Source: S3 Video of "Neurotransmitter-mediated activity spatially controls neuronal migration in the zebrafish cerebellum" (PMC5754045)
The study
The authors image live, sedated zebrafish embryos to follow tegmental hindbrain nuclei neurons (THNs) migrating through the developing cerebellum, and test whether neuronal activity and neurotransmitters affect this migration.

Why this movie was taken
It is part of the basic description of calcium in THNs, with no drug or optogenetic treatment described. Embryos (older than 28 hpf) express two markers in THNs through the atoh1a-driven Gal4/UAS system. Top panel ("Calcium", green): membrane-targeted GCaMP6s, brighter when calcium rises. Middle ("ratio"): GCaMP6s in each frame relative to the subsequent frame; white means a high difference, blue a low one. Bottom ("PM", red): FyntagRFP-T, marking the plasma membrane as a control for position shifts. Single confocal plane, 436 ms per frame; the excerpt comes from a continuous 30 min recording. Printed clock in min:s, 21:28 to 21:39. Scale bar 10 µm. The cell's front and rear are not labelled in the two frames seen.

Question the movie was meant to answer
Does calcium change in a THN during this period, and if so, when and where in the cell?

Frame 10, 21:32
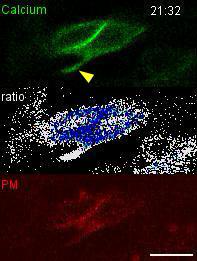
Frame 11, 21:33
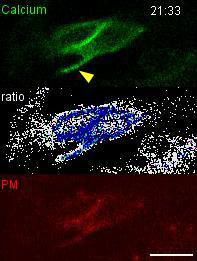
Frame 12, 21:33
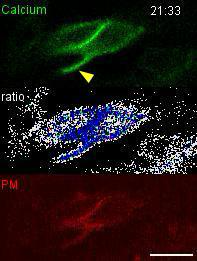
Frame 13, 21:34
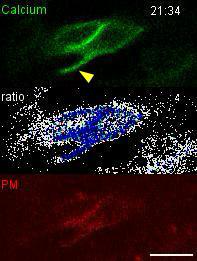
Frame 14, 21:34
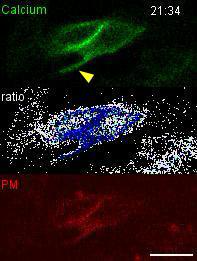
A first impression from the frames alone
A single abrupt calcium transient is largely confined to one thin process in an untreated THN. Frames: the outer process goes from barely visible to bright in GCaMP6s between frames 9 and 10, with a solid high-ratio patch, and is nearly back to baseline by frame 19. FyntagRFP-T traces the process but shows no comparable jump. The tapered tip and the soma's far side show no matching rise. Inference: the process can act as a separate calcium compartment, through local channel opening or store release. Only one event is shown, and front and rear are unlabelled.

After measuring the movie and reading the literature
Brief calcium flash in a neuron's leading process
In one zebrafish hindbrain neuron, one short calcium rise lights up a thin process while the measured cell-body regions stay nearly flat, and the source paper already reports and plots this same event.

What cannot be tested comes first. This movie holds one event in one process of one cell, in one plane, for eleven seconds. It cannot say whether channels or stores supplied the calcium, what triggered it, or whether the cell then moved differently. No other movie of the paper has a calcium reporter, so none could show a repeat.

The first reader saw the event correctly. The outer process is flat for nine frames, steps to 6.6 times baseline in one 436 ms frame, peaks at ninefold and is almost back by frame 19. The soma of the same cell, its tapered end and the neighbouring cell change by about one percent on average, where a 7.5-17% change in a single frame would have been found.

Measurement adds an order. In frame 10 the middle of the process stands at about 0.8 of its plateau and the base at 0.3, in 48 of 48 shifted measuring lines; the extreme tip, at 0.6, is never ahead of the middle. Decay is slower at the base by about half a second. I infer that calcium starts out in the process and fades where the volume of the soma begins.

Several measurements speak against a sealed compartment or a perfect control. The base doubles, and the neck and soma edge rise by 20-50% and do not fully come back. The red membrane marker nearly doubles in frames 11-13, and in the mid-process may already rise in frame 10 (z 2.0). Movement, swelling or bleed-through could do that. None makes the event: a doubling predicts about 19 green levels and 77 were seen, and the red-normalised rise is still 3.3-4.5 times. So 'largely confined to the process' is fair, and 'a separate compartment' remains an inference.

The event is already published by the source. Its movie title is that calcium signals are often recorded in front-oriented extensions. Fig 2L shows this event with an arrow on the process. S1 Fig gives a kymograph with a second, earlier and weaker event, profiles of both colours ending at the 'leading process tip', and the share of front signals, about a third. The authors also state that such front-biased signals were known in culture and slices. Fig 1 and S2 Fig add nothing on process calcium. A review covers front-local calcium pulses in migrating cells, and a later study ties calcium to leading-process extension in olfactory interneurons.

What is left is the mid-before-base order and the late red rise, both from a single event in compressed display data. The finding is real, ordinary for this paper, and scored low.

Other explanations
(1) Process moves into focus: for, red about doubles in f11-13 and mid-process red is already 1.47x in f10; against, distal red is 0.95x when distal green is 6.6x, and doubling predicts a quarter of the peak. Main cause 3%; minor contributor 35%. (2) Green bleed-through makes the red rise: for, dR and dG correlate (r 0.89); against, dR/dG 0.05 in f10 then 0.13-0.18, noisy. About 40% for the red rise; it does not explain the green event. No single-label control exists to decide. (3) Whole-cell transient diluted in the soma: for, base and neck rise, thin processes exaggerate a membrane signal; against, soma flat to about 1% on average. 15% for a hidden rise of a few percent. (4) Raster timing fakes the mid-before-base order: base and mid are about 15 image lines apart, a small share of a 436 ms frame if scanned conventionally (inference; scan direction not found in the passages read). 5-10%. (5) Overlay or compression: the event is also in Fig 2L and S1E. Under 1%. (6) Process of another cell: it is continuous with the right cell's underside in this plane. Under 10%.

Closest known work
Nearest: PMC5754045 (opened), the same cell and event, shown, profiled and counted. Left as new: only the mid-before-base order and the transient red rise, each from 1 event. PMC4421034 (opened, passages): review of local Ca2+ pulses at the front of migrating cells; cites Wei 2009 and Guan 2007 (long-range Ca2+ from growth cone to soma under Slit-2, known here from its title only). Same: front-local or front-to-soma calcium; differs: cell types, and Guan's was induced. PMC11790904 (opened, passages): leading-process extension triggers Ca2+ transients in migrating olfactory interneurons via Tmem63b; differs: culture, tied to somal translocation. PMC7490296 (opened, passages): review, somatic transients and translocation. PMC4245908 (opened, passages): IP3-receptor calcium release and leading-process cytoskeleton in GnRH neurons. PMC3724331: could not be opened.

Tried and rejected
Position shift as main cause (red normalisation, registration). Large whole-cell transient (soma, taper, left cell flat). Codec crosstalk into the red panel: green there stays 2-6 levels with no event. Order as an effect of line placement: 48 of 48 jittered lines keep mid ahead of base. Start at the extreme tip: rejected, 0 of 48. Link to later retraction from the S1A strip: unreadable, the line is fixed and the cell moves off it (inference). Undecided: cause of the red rise and of the lasting neck rise.

